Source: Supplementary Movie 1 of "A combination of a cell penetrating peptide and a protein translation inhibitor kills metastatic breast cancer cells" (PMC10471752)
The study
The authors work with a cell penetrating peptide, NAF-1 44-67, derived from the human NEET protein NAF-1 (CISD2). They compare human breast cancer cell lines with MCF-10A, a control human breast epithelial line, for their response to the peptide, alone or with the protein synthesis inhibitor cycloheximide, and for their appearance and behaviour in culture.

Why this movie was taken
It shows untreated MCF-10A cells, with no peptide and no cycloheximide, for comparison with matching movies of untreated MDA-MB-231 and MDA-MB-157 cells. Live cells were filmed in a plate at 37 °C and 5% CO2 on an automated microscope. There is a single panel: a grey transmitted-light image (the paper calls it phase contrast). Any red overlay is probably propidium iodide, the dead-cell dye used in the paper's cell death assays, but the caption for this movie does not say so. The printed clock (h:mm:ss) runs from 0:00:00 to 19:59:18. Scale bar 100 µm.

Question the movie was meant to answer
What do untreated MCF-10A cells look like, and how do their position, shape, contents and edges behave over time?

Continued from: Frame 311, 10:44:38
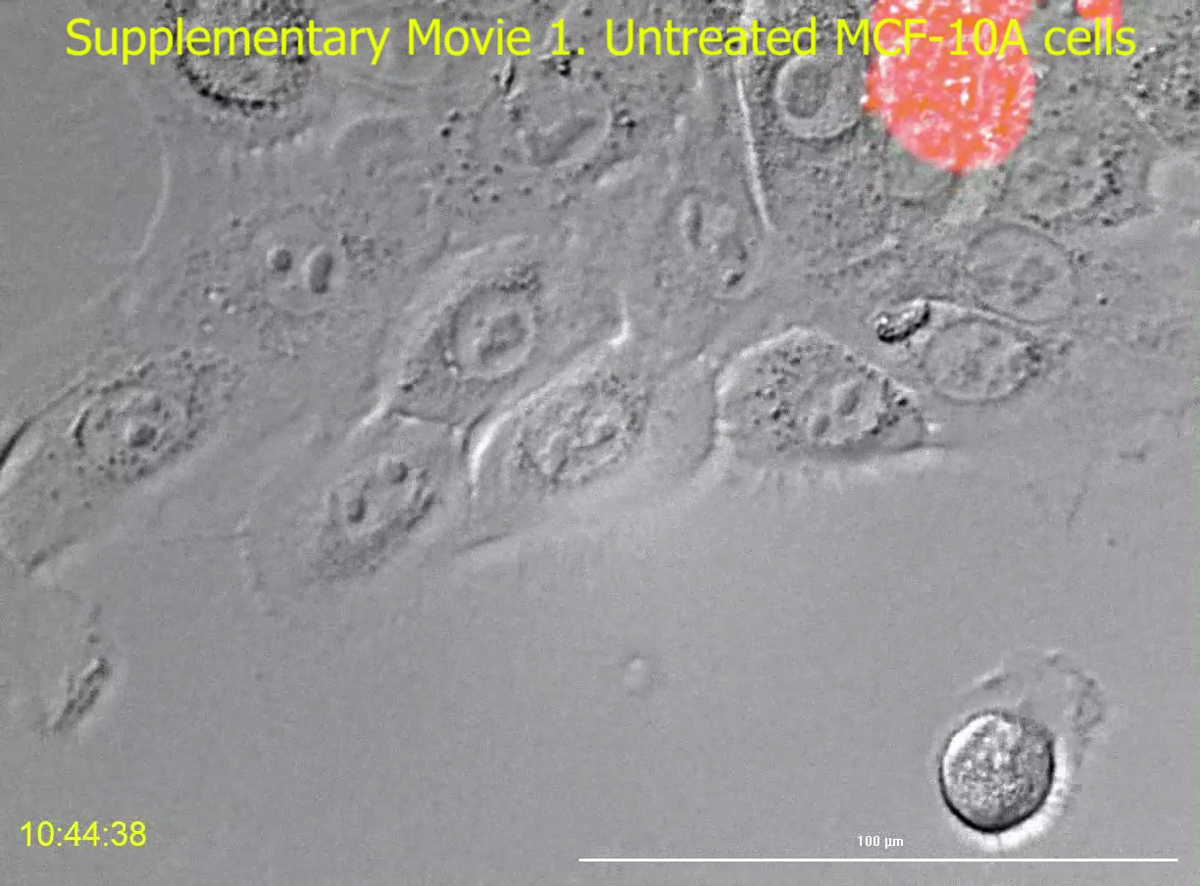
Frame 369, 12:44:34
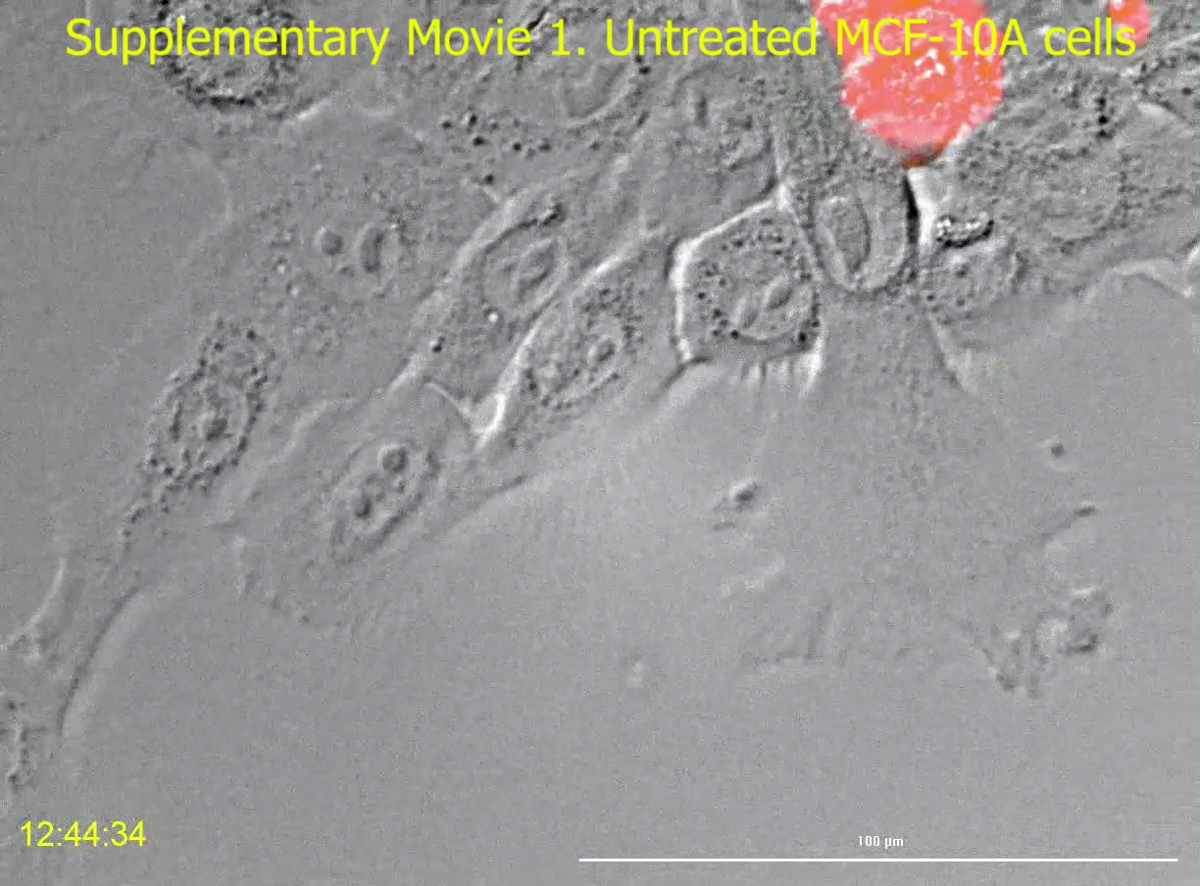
A MCF-10A cell next to the corpse breaks into the open space much like the leader cells known from other migrating epithelia. Its nucleus slides about 24 µm outward and narrows. By 12:07 a ragged, ruffled front emerges ahead of it, and by 12:44 a fan of thin, faintly granular cytoplasm reaches roughly 65 µm beyond the nucleus. Probably Rac-driven actin extends the fan while the nucleus is drawn forward between neighbours. The earlier taut line, now this cell's flank, first lengthens toward the free edge. The adjacent granular cell retreats about 20 µm inward and compacts above retraction fibres. On the other flank, a steep border or cleft grows from the corpse's tip, perhaps where contact is yielding, yet the corpse remains unexpelled.

The near-spherical cell elongates at 11:04, rounds again, then leaves the field after 12:07. It moves patchward after its lamella pointed there, supporting lamella-led crawling over mitotic rounding.

At the lower left, a cell stretches toward an incoming neighbour, forming a smooth concave edge.

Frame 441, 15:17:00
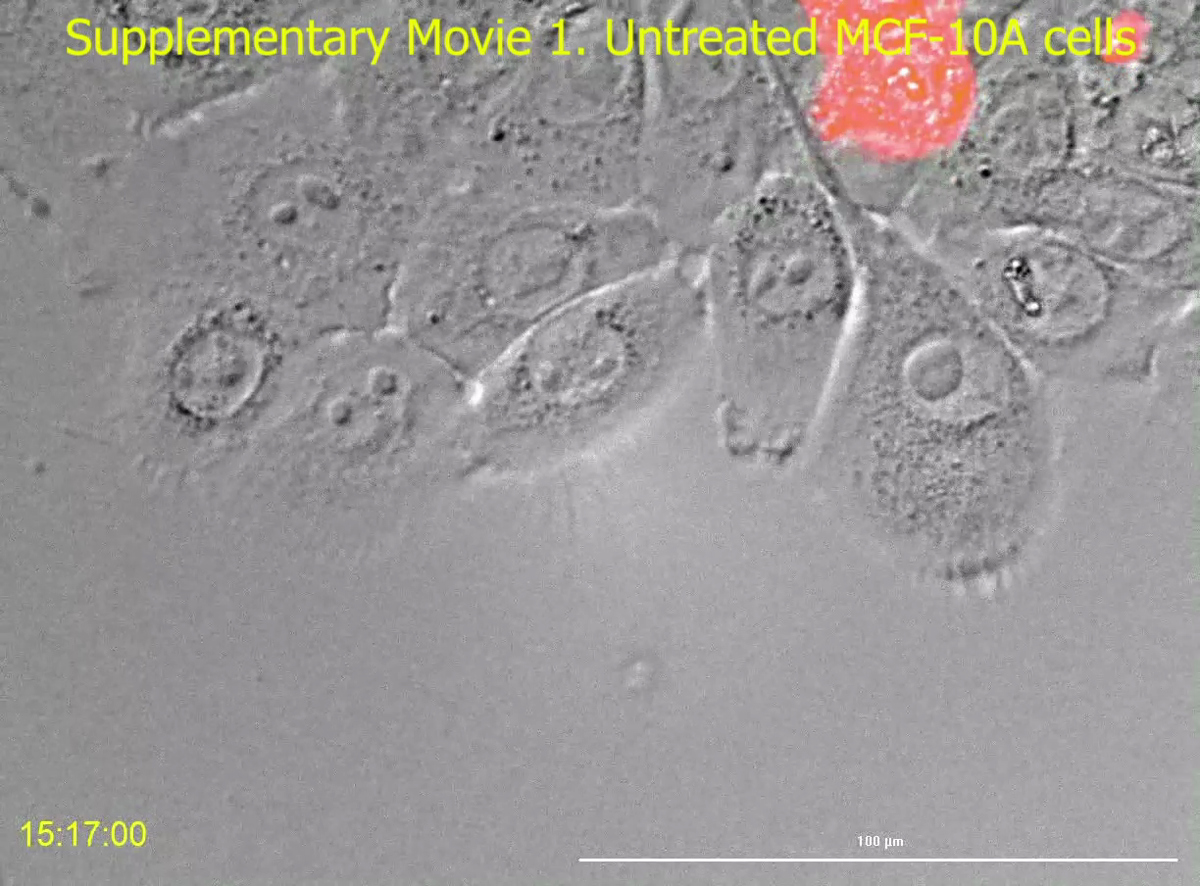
The leading MCF-10A cell polarises, overreaches and then withdraws. Its fan narrows into a spear by 13:34, with ruffles still at the tip at 14:02, while its nucleus follows outward; most of the roughly 27 µm nuclear advance is complete by then. The front then withdraws about 40 µm by 15:17 while the nucleus holds position, so the granular body shortens and widens and the large body inside the nuclear outline, probably a nucleolus, rounds up. Probably front adhesions yielded to myosin II, and no follower supported the advance. A thin tail still runs back beside the corpse.

The adjacent granular cell pulls inward above retraction fibres, but by 14:52 sends a thin lamella into the space beside the leader. On the left, the stretched cell's long process is lost between 14:02 and 14:27, and the cell becomes compact.

The growing cleft below the corpse became the leader's flank, so it was probably that cell's steep margin rather than a failing contact. The corpse has not come away. The second labelled object, from the upper edge, is now a compact body about 8 µm across beside the patch's upper-right cells. It is much smaller than their nuclei, so it is a fragment or a condensed nucleus rather than a newly filled one.

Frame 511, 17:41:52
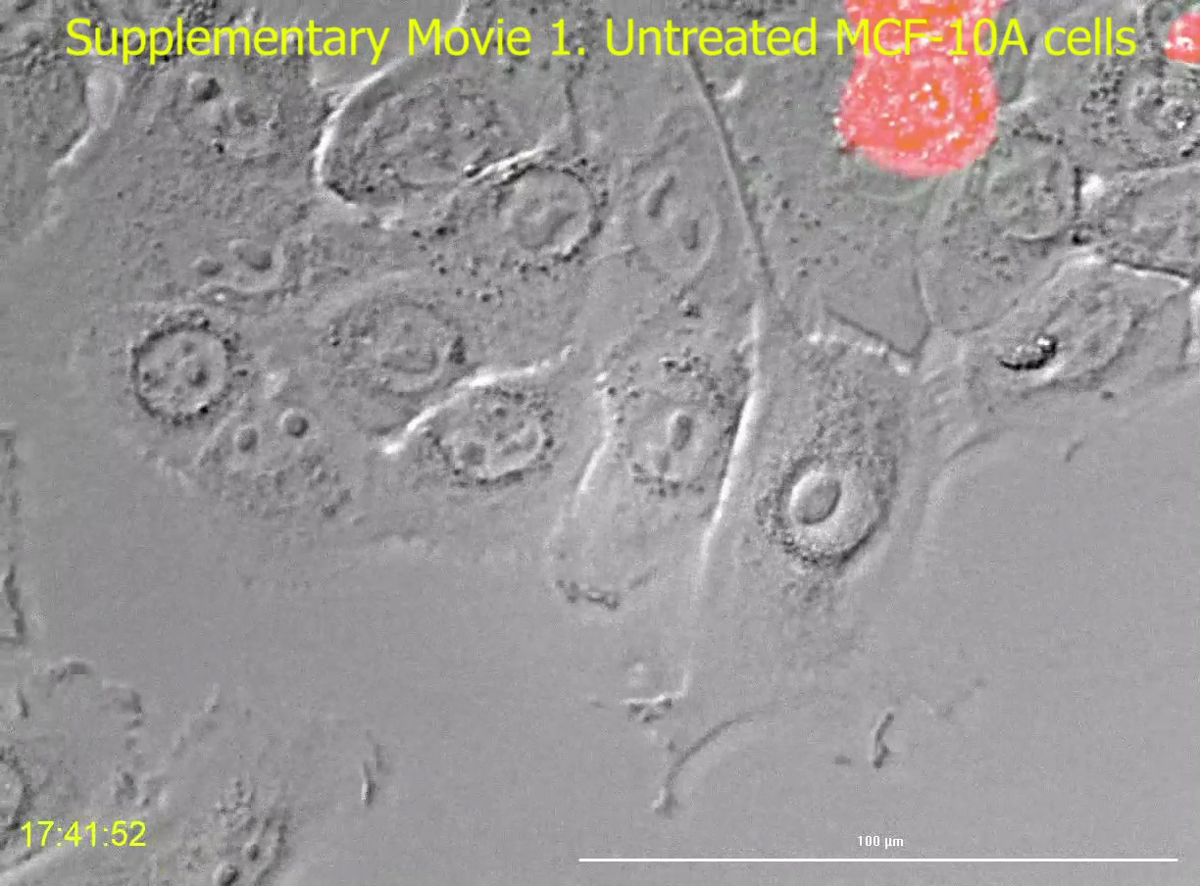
The leading MCF-10A cell relaunches its advance in bursts, and this time neighbours come with it. Its front first withdraws another 8–10 µm by 16:04, leaving a spiky rim of probable retraction fibres while the nucleus stays put. A ruffled lamella then bursts out by about 16:25, sharpens to a spear by 16:32 and spreads into a broad fan by 16:45; it partly withdraws by about 17:00 and pushes out again by 17:16, as the nucleus follows roughly 28 µm. This suggests repeated actin-led extension, with the nucleus drawn forward as the front cycles.

The adjacent granular cell advances more steadily, its nucleus moving over 30 µm behind its own lamella. So my "no follower" explanation for the earlier retreat no longer describes this edge, although coordination through junctions is unproven. The next cell flattens, losing its fibres. Ridged cytoplasm links the leader's flank to the vesicle-bearing cell, probably stretched as the leader leaves. Ruffled cells enter the open area from below by 16:29, narrowing the gap.

A flat living cell fills the space behind the leader and reaches beneath the corpse: from about 17:10 a curved outline, probably its nucleus, emerges from under the corpse's lower edge. The corpse is rounded and still attached; no new nucleus is labelled.

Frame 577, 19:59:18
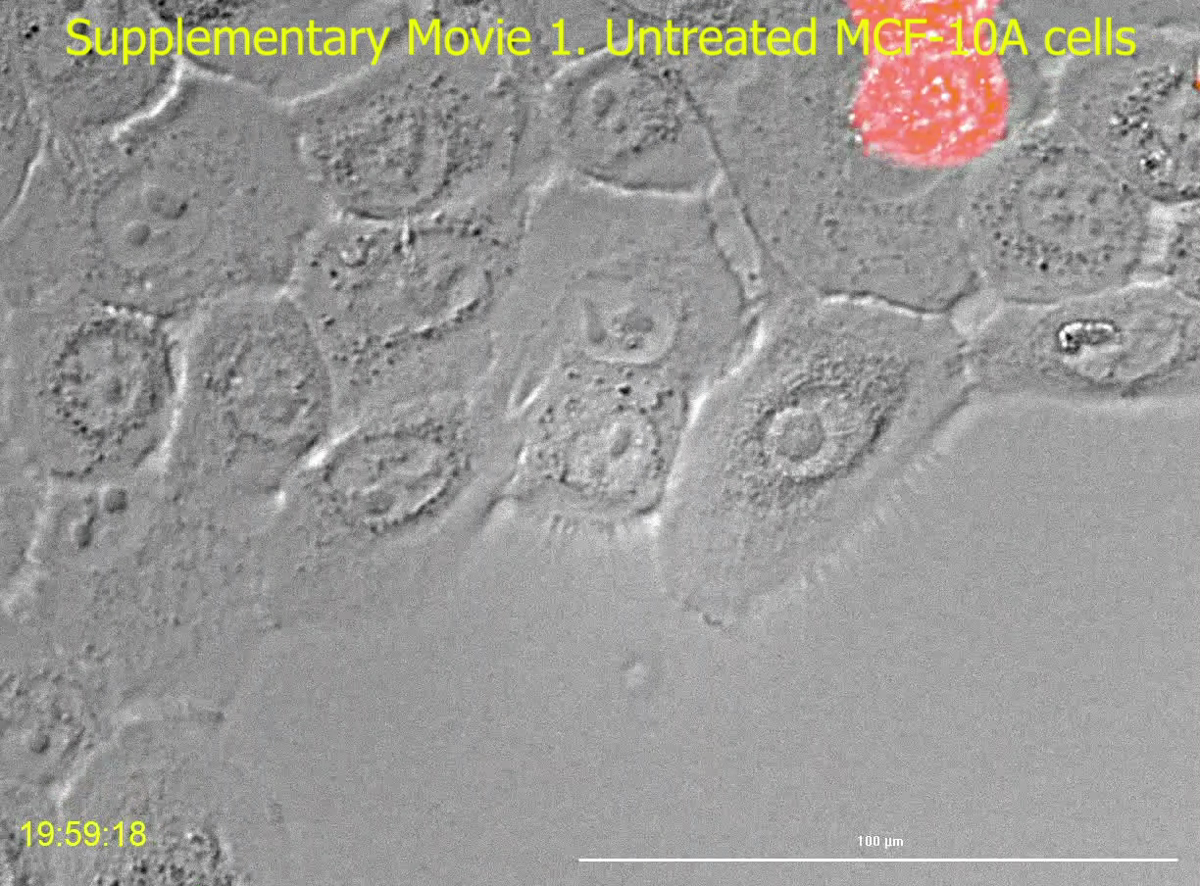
The MCF-10A patch ends by knitting into an epithelial, cobblestone-like sheet, while its free edge pulls back. The leader loses most of its fan by 18:04, its front withdrawing about 15–20 µm; its nucleus follows inward only after 18:26, by about 11 µm, and fine probable retraction fibres mark its edge. So the shared advance in my last note was not sustained. The granular neighbour also squares off above fibres, and the vesicle-bearing cell stretches flat along a smooth, concave rim, probably an actomyosin cable under tension.

Inside, faint or crescent-shaped margins become angular shared borders from about 18:26 to 19:36. The cells become polygonal too, so focus alone is unlikely; probably cadherin junctions mature and tighten as overlaps resolve. The cell behind the granular one meanwhile slides roughly 18 µm outward. At the lower left, cells from below meet the patch and close that gap.

After 13 hours the corpse, compact and about 27 µm wide, probably rides on top of this sheet rather than holding a place within it: a flat, bordered living cell surrounds its lower side, and that cell's curved, probable nuclear outline runs beneath it. Visible neighbours stay spread with unlabelled nuclei.

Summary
Untreated MCF-10A cells behave as a living, crawling epithelial patch in which spreading and contraction keep trading places. Probably actin pushes out thin lamellae, adhesions hold or yield, and myosin II pulls edges and cell bodies in. Contraction first opened weak contacts (to about 0:15), then several steep, narrow cells flattened (to 0:40). Cells exchanged neighbours until 1:47, and the patch resealed a gap about 50 µm wide by 3:52. Edge cells then cycled between protrusion and withdrawal. One cell became permeable at 6:25–6:42 without visible blebbing; its label, probably propidium iodide, filled the nucleus and then the cell remnant. Neighbours pressed against the corpse, and from about 9:30 a living neighbour's nucleus overlapped it, most likely beneath; the corpse stayed attached for 13 hours. From about 11 hours a leader-like cell advanced, retreated by 15:17, advanced again in bursts from about 16:25 and withdrew once more. Meanwhile, between about 18:26 and 19:36, cells inside the patch became polygonal with sharp shared borders, giving a cobblestone-like sheet.

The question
This movie answers the question clearly for one field, but only partly for MCF-10A cells generally. The cells are mostly flat and adherent, with granules gathered around visible nuclei and thin lamellae (0:00:00, 0:39:57). Position changes constantly: nuclei typically move tens of micrometres over hours, while the patch stays connected. Shapes shift between spindle, fan and polygon. Granules and vesicle clusters mostly stay near nuclei but disperse and compact. Free edges ruffle, retract over fine fibres and become concave; internal borders sharpen late (10:44:38, 19:59:18). One clear death (6:42:16), plus small labelled fragments, cannot give a death rate. Without the matching movies, differences from the cancer lines cannot be judged.

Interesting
1. The corpse probably ends up on top of the layer without leaving it. A neighbour's nucleus disappears under it around 9:30, and a probable nucleus emerges from beneath it after 17:00. In MDCK epithelia, lamellipodia seal the base beneath a dying cell before a contractile ring completes its expulsion, and at low packing density crawling can do most of the work (PMC7810754). Perhaps the first step happened here without the second. The overlap is fairly certain; which cell is uppermost and why the corpse stays are guesses. Imaging depth with actin and myosin reporters, and comparing laser-killed with apoptotic cells at low and high density, would test it.

2. The leader's front moves first and its nucleus follows, and twice the front withdraws before the nucleus or while it holds position. Adhesion lifetime may set this rhythm. The sequence is clear, but in one cell. Paxillin imaging and mild myosin or Rac inhibition could test it.

3. Several borders become angular within about an hour near the end, suggesting junctions mature together, perhaps through crowding or local tension. The change is clear; junctional identity is not. E-cadherin imaging, calcium removal and different seeding densities would help.

